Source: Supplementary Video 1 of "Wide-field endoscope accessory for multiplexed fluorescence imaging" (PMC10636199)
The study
The authors build a thin fiber-coupled accessory (2.6 mm diameter tip) that fits through the working channel of a medical endoscope. A miniature mirror scans laser beams at 488, 660 and 785 nm over tissue, and fluorescence is collected in three channels. They test it in live, anaesthetised CPC;Apc mice, which are engineered to develop colonic adenomas spontaneously.

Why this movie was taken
It is the single-channel 488 nm recording from the in vivo test. Three labelled peptides were sprayed together onto prolapsed rectum carrying an adenoma (about 4 mm) next to normal mucosa, left 10 min, then rinsed with PBS. This channel shows KCC*-FITC, a peptide that binds Prdx1, in pseudo-colour blue (brighter means more fluorescence). The tip was fixed 10 mm from the tissue. Images are 400 × 400 pixels, reconstructed from a Lissajous scan, captured at 10 frames per second, then brightness-adjusted and median-filtered. There is a scale bar, but its length is not given in the available text; no clock is printed.

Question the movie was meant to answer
How is the KCC*-FITC signal distributed over the imaged mucosa, and how does the image behave over time in a live animal?

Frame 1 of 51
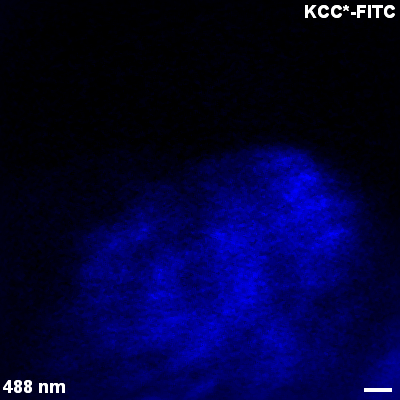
The tissue is rectal mucosa of a living CPC;Apc mouse, in which colonic epithelial cells that lose Apc function keep β-catenin active, proliferate and build crowded, distorted crypts: an adenoma. Normal mucosa beside it renews in an orderly way, from crypt base to surface. Prdx1 is a peroxiredoxin that breaks down peroxides; in other work its expression is increased in colorectal cancer [PMC6210826], probably helping dividing cells tolerate oxidative stress. KCC*-FITC was applied to the surface and rinsed before imaging, so the movie probes where peptide stayed and whether that pattern holds while the animal breathes and its gut moves.

At the start, peptide is already retained, unevenly, over a rounded, lobed mass that is plausibly the adenoma. Retention is strongest along one shoulder of the mass and in a band through its middle, about equally, with dimmer hollows between, which may be furrows or areas with less accessible target. Beyond the rim the signal drops almost to nothing, which could be tissue out of range. On the flank away from the rim the signal only partly falls before a second surface with signal enters at the edge of the view. That surface could be neighbouring mucosa, but this channel alone cannot identify it. Surface tilt, trapped peptide, mucus and autofluorescence at 488 nm could also shape the pattern, so brightness is not a direct map of Prdx1. Individual crypts and cells are not resolved.

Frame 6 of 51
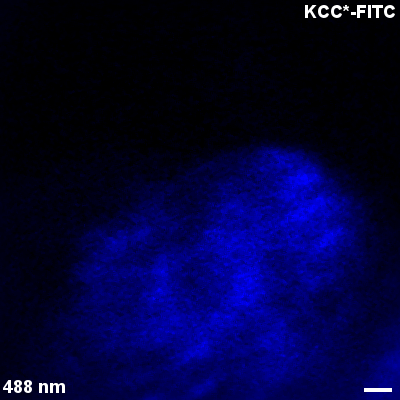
The mucosa holds its peptide and stays still over these five frames, about half a second if they follow the 10 per second capture rate. The retained KCC*-FITC keeps the same layout: the strong shoulder, the central band and the dim hollow beside it all stay within about a twentieth of the scale bar, while the fine grain changes from frame to frame without direction and is best read as detection and scan noise. That persistence makes the coarse pattern a property of the tissue surface or of fixed illumination, rather than noise, but it still cannot separate Prdx1 binding from furrows or trapped peptide.

No washout or steady fading is visible, though half a second is too short to test how firmly the peptide is bound. The rim and lobes show no contraction or sustained drift. An anaesthetised mouse breathes roughly once or twice a second, or more slowly when deeply anaesthetised, so this interval may simply fall between breaths.

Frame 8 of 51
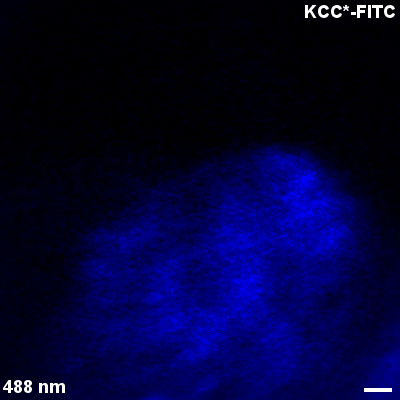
The mass begins to move at the end of these two frames, about 0.2 s at the stated capture rate, and carries its KCC*-FITC with it. It is still at rest one frame earlier; then, within about 0.1 s, the dimmer lobe and the patch beside the hollow slide toward the shoulder by roughly a sixth of the scale bar and the central band by about a tenth, while the shoulder barely shifts. The unequal steps suggest soft mucosa beginning to flex rather than sliding as one piece.

Signal from the whole mass falls by 3 to 4% in the same step. A surface that has tilted or moved away, or that moved during the scan, would do this; peptide leaving the tissue would not usually be so abrupt. Epithelial renewal or a change in Prdx1 level takes hours to days, and a smooth-muscle contraction would usually build over longer than this, so a breath, a twitch or a small shift of the tip is more likely. The uneven retention was set during the application and rinse, through binding, trapping or both, and this interval cannot tell them apart.

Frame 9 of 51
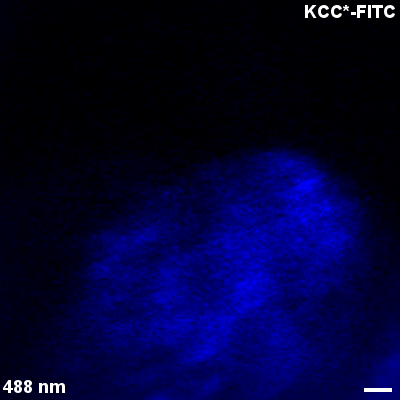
The mass moves further from its resting place, carrying its retained KCC*-FITC with it. Within one frame, about 0.1 s, the central band, the patch beside the hollow and the streaks below continue toward the shoulder, while the shoulder and its rim now settle mainly away from the edge of the mass; each step is about a tenth to a sixth of the scale bar. In two frames the dimmer lobe and the patch have moved by a quarter to a third of the scale bar and the shoulder by about a fifth, so the surface is tilting or flexing as it moves. Because neighbouring landmarks move together, this is displacement rather than peptide redistributing, which should not reshape a millimetre-scale pattern this fast.

A displacement this quick is more like a breath, or a tug passed on through the pelvic tissue, than a slow smooth-muscle contraction. Slight movement of the tip relative to the mouse would look similar, and one step cannot show a rhythm; a return over the next frames would favour breathing. The mass is now about 7% dimmer than at rest, all over, which suits a changed surface angle or distance, or smearing during the scan. Recovery with the return would rule out peptide loss.

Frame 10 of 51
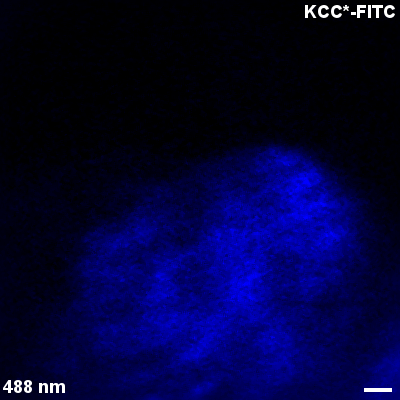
The mass recoils to its resting place, carrying its retained peptide with it. Within about 0.1 s the central band, the patch beside the hollow and the dimmer lobe slide back away from the shoulder by roughly a quarter of the scale bar, and the shoulder rises toward the rim by about a fifth. Every landmark lands within about a twentieth of the scale bar of where it was before the movement. An excursion of about 0.2 s with such a complete return suits a breath, or soft tissue springing back elastically after a tug; tip movement would also fit, and one cycle cannot show a rhythm.

The whole mass regains its resting brightness in the same step, and the hollow between the central band and its neighbouring patch is again well defined. Peptide was rinsed away beforehand, so new binding is an unlikely cause. The surface has more likely returned to its former angle and distance, or stopped smearing during the scan. The hollow's return in the same place favours a real fold or poorly labelled strip, without deciding which.

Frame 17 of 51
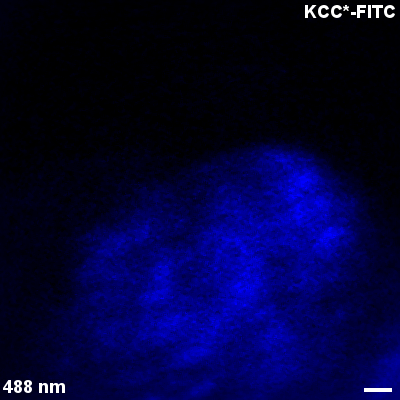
The mass stays at rest in the place it held before the movement and keeps its retained KCC*-FITC pattern. Over seven frames, about 0.7 s, the shoulder, the central band and the streaks below it stay within about a twentieth of the scale bar, so the recoil was complete and the tissue has not resettled in a new position. A quick out-and-back movement followed by stillness fits a breath and the pause after it; a single tug with elastic recoil, or a brief tip movement, fits equally well until it repeats.

The mass keeps the same overall brightness as before the movement, so neither peptide loss nor FITC bleaching is evident. Small differences along the central band stay close to the frame-to-frame flicker.

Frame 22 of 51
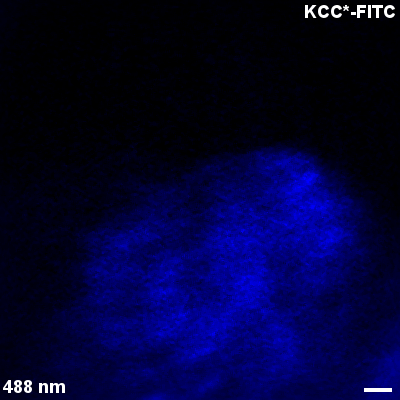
The mass stays at rest for most of this half second, then starts a second excursion in the last frame. The dimmer lobe and the patch beside the hollow slide toward the shoulder by about a sixth to a fifth of the scale bar, and the central band and lower streaks by slightly less, while the bright shoulder moves only slightly. The direction and the unequal movement repeat the first onset, which again suggests soft mucosa flexing or tilting rather than sliding as one piece. The movement is several times larger than the wobble at rest.

It comes 1.4 s after the first onset, a spacing that would suit slow breathing: in other work, isoflurane deep enough to slow mice to 40 to 45 breaths per minute counts as deep anaesthesia [PMC10769950]. Two onsets do not prove a rhythm, and tip movement remains possible.

The whole mass dims by about 5% in that same frame and the patch beside the hollow looks more diffuse, probably from movement during the scan or a changed surface angle. The same dimming recovered fully after the first excursion, so this is not evidence of peptide leaving the tissue.

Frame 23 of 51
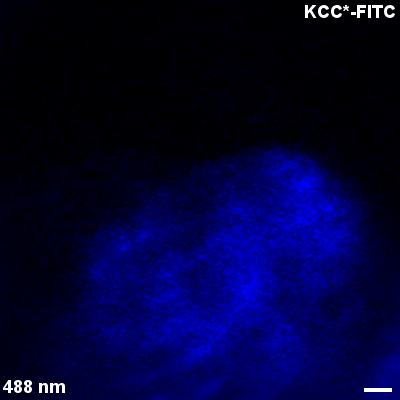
The second excursion continues, and the shoulder now joins it. Within about 0.1 s the shoulder, the central band, the dimmer lobe and the streaks below all settle away from the rim by about a tenth of the scale bar, and the patch beside the hollow moves slightly more, still also toward the shoulder. The first excursion took the same path: a sideways slide of the lobe and patch, then a settling of the whole mass. Such repetition suits a force applied the same way each time, as in breathing, although coupled tip movement would repeat too.

The mass stays about 4 to 5% dimmer than at rest. The hollow and the lower end of the central band are better defined than in the previous frame, but the patch and the shoulder remain dim, so the surface is probably still tilted or farther from the tip. This says nothing new about Prdx1 binding versus trapping.

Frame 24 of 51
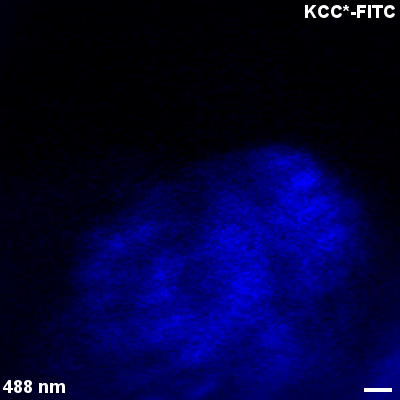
The mass springs back toward the dimmer lobe, undoing the shift of the last two frames while keeping its KCC*-FITC. Within about 0.1 s the patch beside the hollow moves roughly a quarter of the scale bar, the dimmer lobe about a fifth, and the central band, the lower streaks and the shoulder about a sixth, the shoulder mainly rising toward the rim. All return close to their resting places.

This repeats the recoil at frame 10, 1.4 s earlier. A brief excursion, quick return and long rest suit breathing under deep anaesthesia, where short breaths are separated by pauses. Two episodes do not prove a rhythm, and breathing-coupled tip movement would look similar.

The whole mass, including the upper central band, regains its resting brightness. The surface has probably returned to its former angle and distance; new peptide binding is not needed.

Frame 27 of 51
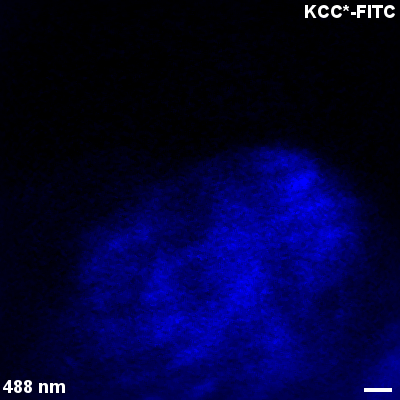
The mass settles after its second brief excursion and keeps its retained KCC*-FITC. Over these three frames, about 0.3 s, the shoulder, the central band and the patch beside the hollow stay where the spring-back left them, within about a twentieth of the scale bar and without sustained drift. Quick movement followed by rest matches the first episode, so breaths separated by pauses remain a reasonable guess. A third excursion about 1.4 s after the last would support a rhythm much better than this short rest can; periodic tip movement would still need excluding.

Brightness stays at its resting level across the mass, with only flicker in the upper central band, so the dimming during the excursion left no lasting loss of peptide or FITC. This does not help separate Prdx1 binding from trapped peptide.

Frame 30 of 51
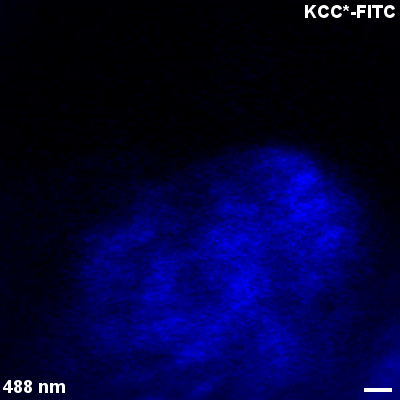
The mass stays at rest and keeps its retained KCC*-FITC. Over these three frames, about 0.3 s, the shoulder, the central band, the patch beside the hollow and the lower streaks hold their places to within about a twentieth of the scale bar. The rest since the spring-back has now lasted about 0.6 s, roughly half the quiet stretch that followed the first episode. That fits a pause between slow breaths under anaesthesia, but stillness alone is weak evidence: a tug that has ended, or tip movement that has stopped, would also leave the tissue quiet. If the 1.4 s spacing is real, the next excursion should come in roughly another 0.6 s.

Small differences at the upper end of the central band come and go between frames, so neither peptide redistribution nor a lasting change of fold is shown. The strong shoulder again gives no sign of washout or bleaching.

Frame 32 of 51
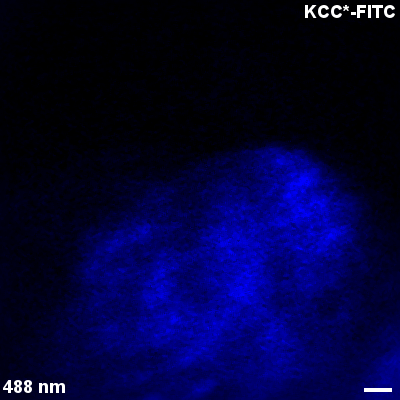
The mass stays at rest for another 0.2 s, holding its KCC*-FITC in the same places. The shoulder, the central band and the patch beside the hollow remain in register apart from small wobbles without a shared direction, so no third excursion has begun. None is due yet if the spacing is real: on the earlier timing it should start in about 0.4 s. The rest has lasted about 0.8 s, still shorter than the first quiet stretch of about 1.1 s. A pause between breaths remains possible, but so does tissue or a tip that has simply settled.

Brightness of the shoulder, the central band and the patch beside the hollow stays at its resting level. Small local changes are within the flicker and do not show peptide washing out or bleaching across the surface.

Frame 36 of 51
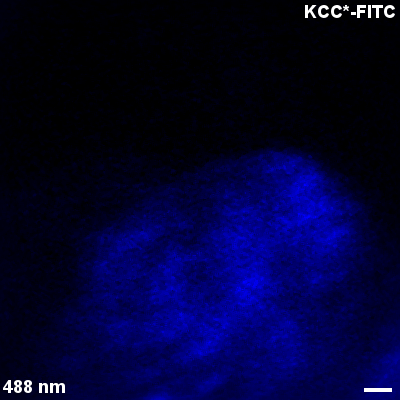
The mass starts a third excursion on schedule, carrying its retained KCC*-FITC with it. It rests for about 0.3 s; then, within the last 0.1 s, the dimmer lobe, the patch beside the hollow, the lower streak and the central band shift together toward the shoulder, by roughly a quarter to a third of the scale bar. The shoulder moves about a tenth, toward its flank and away from the rim, so the soft mucosa again flexes unevenly.

The onsets fall 1.4 s apart, near 43 per minute, within the range reported for deeply anaesthetised mice. This timing strengthens breathing and weakens a single passive tug or lasting resettling, although breathing-coupled or periodic tip movement remains possible. A recoil toward the dimmer lobe should follow.

The whole mass dims by about 9%, the shoulder included, in the same step. That abruptness suits changed surface angle, distance or movement during the scan better than bleaching or peptide loss, as does the full recovery after the first two excursions.

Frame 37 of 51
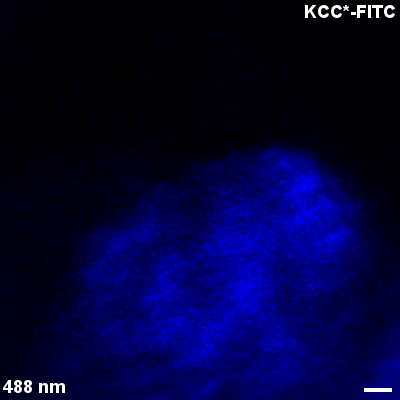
The mass recoils toward the dimmer lobe, as expected, and its retained KCC*-FITC travels with it. Within about 0.1 s the dimmer lobe and the patch beside the hollow recover more than half of their slide, moving back by about a fifth to a third of the scale bar, and the central band about half. The return is not complete: the mass as a whole still sits about a tenth of the scale bar from rest, mainly displaced away from the rim, and the shoulder's bright texture has hardly moved back at all. The soft mucosa is again flexing unevenly, the far lobe relaxing before the shoulder.

The sideways slide followed by a phase in which the whole mass sits lower repeats the sequence at frames 22 and 23. Three excursions at nearly even spacing make slow breathing under anaesthesia the best explanation. Tip movement coupled to breathing would still look similar.

The mass regains most of its brightness and the shoulder a sharper edge, which supports a change of surface angle, distance or movement during the scan as the cause of the dimming. Bleached FITC or lost peptide would not be expected to recover this fast. Whether Prdx1 binding or trapping holds the peptide remains unresolved.

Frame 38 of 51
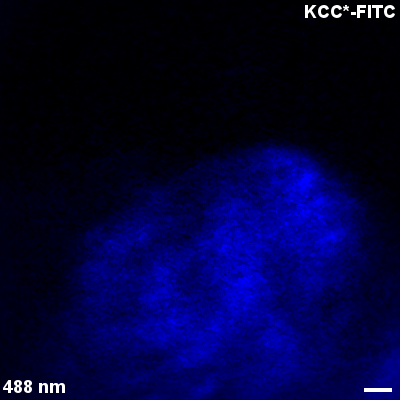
The mass finishes its recoil, and the retained KCC*-FITC arrives back at its resting places. Within about 0.1 s the shoulder rises toward the rim by about a tenth of the scale bar, and the central band and the patch beside the hollow slide a similar distance back toward the dimmer lobe. The soft tissue is probably relaxing to its resting position at the end of a breath, though breathing-coupled tip movement would look similar.

Brightness returns to its resting level across the mass, and the hollow is as well defined as it was before the breath, much as after the recoils at frames 10 and 24. Recurrence at the same phase suits a surface that passes through the same tilt or distance each cycle, or that scans more sharply once it stops, rather than new peptide binding. A pause should follow if the rhythm holds.

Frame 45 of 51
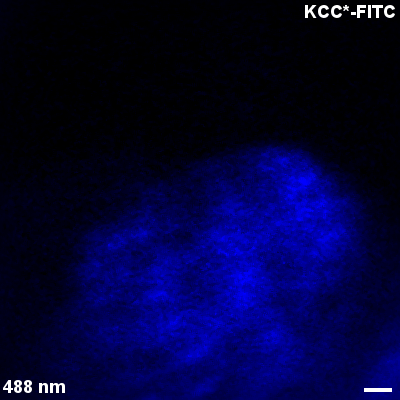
The mass pauses after its third excursion, as the last note expected, and keeps its KCC*-FITC in place. Over about 0.7 s the shoulder, the central band and the patch beside the hollow stay in register, with only small wobbles in no shared direction. A third quick movement followed by rest strengthens the reading of slow breaths separated by pauses under anaesthesia, though tip movement coupled to breathing would pause in the same way. If the spacing holds, the next shift toward the shoulder should begin in roughly 0.5 s, just before the movie ends.

After about 4.4 s of imaging the mass is as bright as at the start, within about 1%, so neither washout nor strong FITC bleaching is evident. That persistence is compatible with Prdx1 binding, but peptide trapped in mucus or furrows could last as long.

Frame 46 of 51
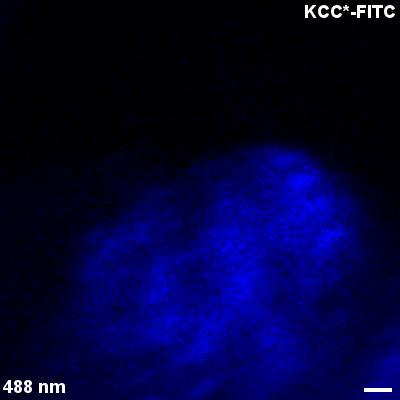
The mass stays in its pause and keeps its retained KCC*-FITC in the same places. Over about 0.1 s the shoulder, the central band and the streak below it stay within about a twentieth of the scale bar of their resting places, so the fourth excursion has not begun. Rest has now lasted about 0.8 s since the recoil finished, which still fits slow breaths separated by pauses; the next shift toward the shoulder is due in roughly 0.4 s.

Brightness does not change beyond the flicker anywhere on the mass. This adds nothing to the question of Prdx1 binding versus trapping.

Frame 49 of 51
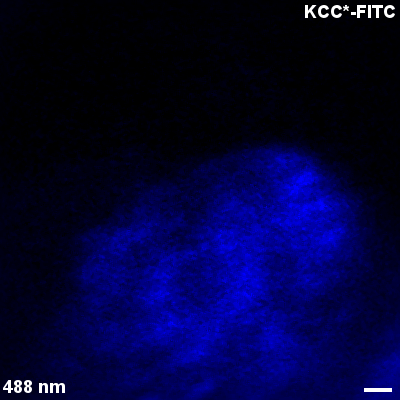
The mass stays in its pause and keeps its KCC*-FITC. Over these three frames, about 0.3 s, the shoulder, the central band and the lower streaks stay within about a twentieth of the scale bar, without moving together toward the shoulder, so a fourth excursion has not begun. Rest since the recoil has reached about 1.1 s, similar to the quiet stretch after the first episode. The earlier spacing puts the next onset about 0.1 s from now, so its absence does not yet count against slow breathing; continued stillness in the last two frames would begin to. Breathing-coupled tip movement remains an equal match.

The hollow stays in the same place, at about two thirds of the brightness of the patch and band on either side, and is ringed by signal here. Its persistence favours a real furrow or poorly labelled strip, while small changes in its outline are within the flicker. No washout or bleaching is evident.

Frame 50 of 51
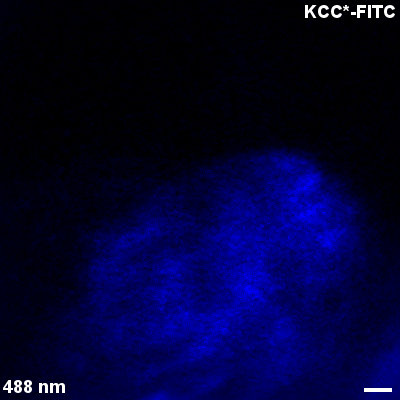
The mass begins its fourth excursion when the rhythm predicted, carrying its retained KCC*-FITC with it. Within about 0.1 s the patch beside the hollow, the lower streaks and the dimmer lobe shift together toward the shoulder by roughly a quarter to a third of the scale bar. The central band moves about a fifth, and the shoulder about an eighth, mainly away from the rim, so the soft mucosa is flexing unevenly again.

This onset comes 1.4 s after the third, which came 1.4 s after the second, near 43 per minute. Such regularity favours slow breathing under anaesthesia over random tugs. Smooth muscle can also be rhythmic, but the pacemaker cells of the mouse internal anal sphincter fire at about 67 per minute in other work [PMC7316801], and a 0.2 s jerk with a one-second rest is an unlikely shape for such a contraction. Breathing-coupled tip movement would look similar.

The whole mass dims by about 10% and the patch and upper central band soften, probably through tilt, distance or movement during the scan. The same dimming has recovered after every earlier excursion, so it argues against peptide loss, but it cannot separate Prdx1 binding from trapping.

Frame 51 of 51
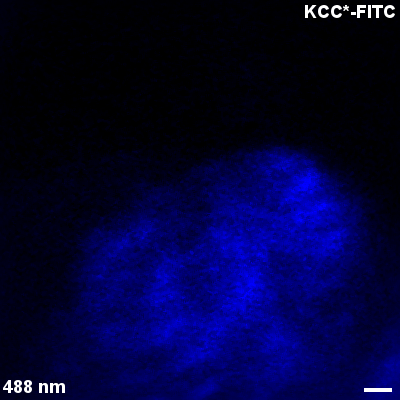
The mass begins to recoil toward the dimmer lobe, carrying its retained KCC*-FITC with it, and the movie ends before it is back at rest. Within about 0.1 s the patch beside the hollow, the lower streaks and the dimmer lobe move back by roughly a fifth to a quarter of the scale bar and the central band by less. The shoulder's bright texture hardly moves, and the whole mass still sits about a tenth of the scale bar from rest, as it did at frame 37. The far lobe again relaxes before the shoulder, so the soft mucosa flexes as before.

Onsets at frames 8, 22, 36 and now 50 are 1.4 s apart, which makes slow breathing under anaesthesia the best explanation, though breathing-coupled tip movement is not excluded.

The mass regains most of its brightness at this phase, favouring a repeated change of tilt or distance, or less smearing, over new binding. Over about 5 s the peptide pattern moves with the surface without evident washout or strong bleaching, but whether Prdx1 binding or trapping holds it remains unresolved.

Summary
The CPC;Apc mouse grows adenomas where epithelial cells lose Apc and keep β-catenin active. In other work, colorectal cancer often carries more Prdx1, a peroxide-removing enzyme [PMC6210826]. Peptide that stays on the mucosa after the rinse, by binding or trapping, gives the pattern. From the start, a rounded, lobed mass, plausibly the adenoma, holds KCC*-FITC unevenly: strongly along one shoulder and a central band, weakly in a hollow beside the band.

This layout lasts the whole recording, about 5 s at 10 frames per second. The mass makes four brief excursions, starting at about 0.7, 2.1, 3.5 and 4.9 s, and rests for about 1.1 s between them. In each, the lobe and patch far from the shoulder slide toward it and the shoulder settles away from the rim. The first three end with the mass back where it started within about 0.2 to 0.3 s; the movie stops during the fourth recoil. Signal over the whole mass falls by 5 to 10% during each excursion and recovers with the recoil. The 1.4 s spacing, near 43 per minute, probably reflects slow breathing; 40 to 45 breaths per minute is reported for deep isoflurane anaesthesia in mice [PMC10769950]. Breathing-coupled tip movement would look similar.

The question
The movie answers the question partly. The mass retains KCC*-FITC in a patchy but stable distribution: the shoulder, central band and hollow are recognisable in frames 1, 17, 30, 38 and 51. At rest, every part of the pattern stays within about a twentieth of the scale bar and brightness does not fall from start to end, so no washout or strong bleaching is evident. The image stays usable in the live animal, with brief shifts and dimming (frames 8–9, 22–23, 36–37, 50–51) and full recovery after the first three. The companion recordings of the other two peptides show the same excursions in the same frames, with dimming, so the dimming is not specific to FITC or Prdx1.

The movie does not show that the peptide marks adenoma specifically. The tissue boundary is not identified in this channel: the dark region beyond the rim may be no tissue in range, and the second surface with signal at the edge of the view may or may not be normal mucosa. Tilt, distance, mucus and autofluorescence also affect brightness, and adjusted display values cannot give a tumour-to-normal ratio. Five seconds is too short to test binding stability.

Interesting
The mass retains peptide unevenly, and the hollow keeps its place. In the companion recordings the hollow is also dimmer than its flanks for the EGFR and ErbB2 peptides, though less so, which suggests a furrow or poor access to peptide as at least part of the cause. The shoulder compared with the central band is about equal for KCC*-FITC, weaker for the EGFR peptide and stronger for the ErbB2 peptide. Surface relief alone would probably not give such different patterns, but different dyes, optics, display settings and autofluorescence could. I am fairly sure the pattern is fixed, but not of its cause. Co-registered reflectance, a scrambled FITC peptide and Prdx1 staining of matched sections would separate these.

The mass moves every 1.4 s, suggesting that breathing reaches the prolapsed rectum. I am sure of the rhythm within this recording and moderately sure of its cause, with only four episodes, the last cut off by the movie's end. A chest sensor, longer recording and a fixed fluorescent target would separate breathing from tip movement.

The mass moves unequally. The far lobe and patch slide by about a quarter to a third of the scale bar, while the shoulder moves about half as far, mainly away from the rim, and in the last two episodes it returns later. The movement is many times the wobble at rest, so I trust the inequality, but not its cause: local stiffness or tethering of the adenoma, tilt of a curved surface, or scan distortion. Breath-gated tracking with depth measurement, followed by elastography, could test it.

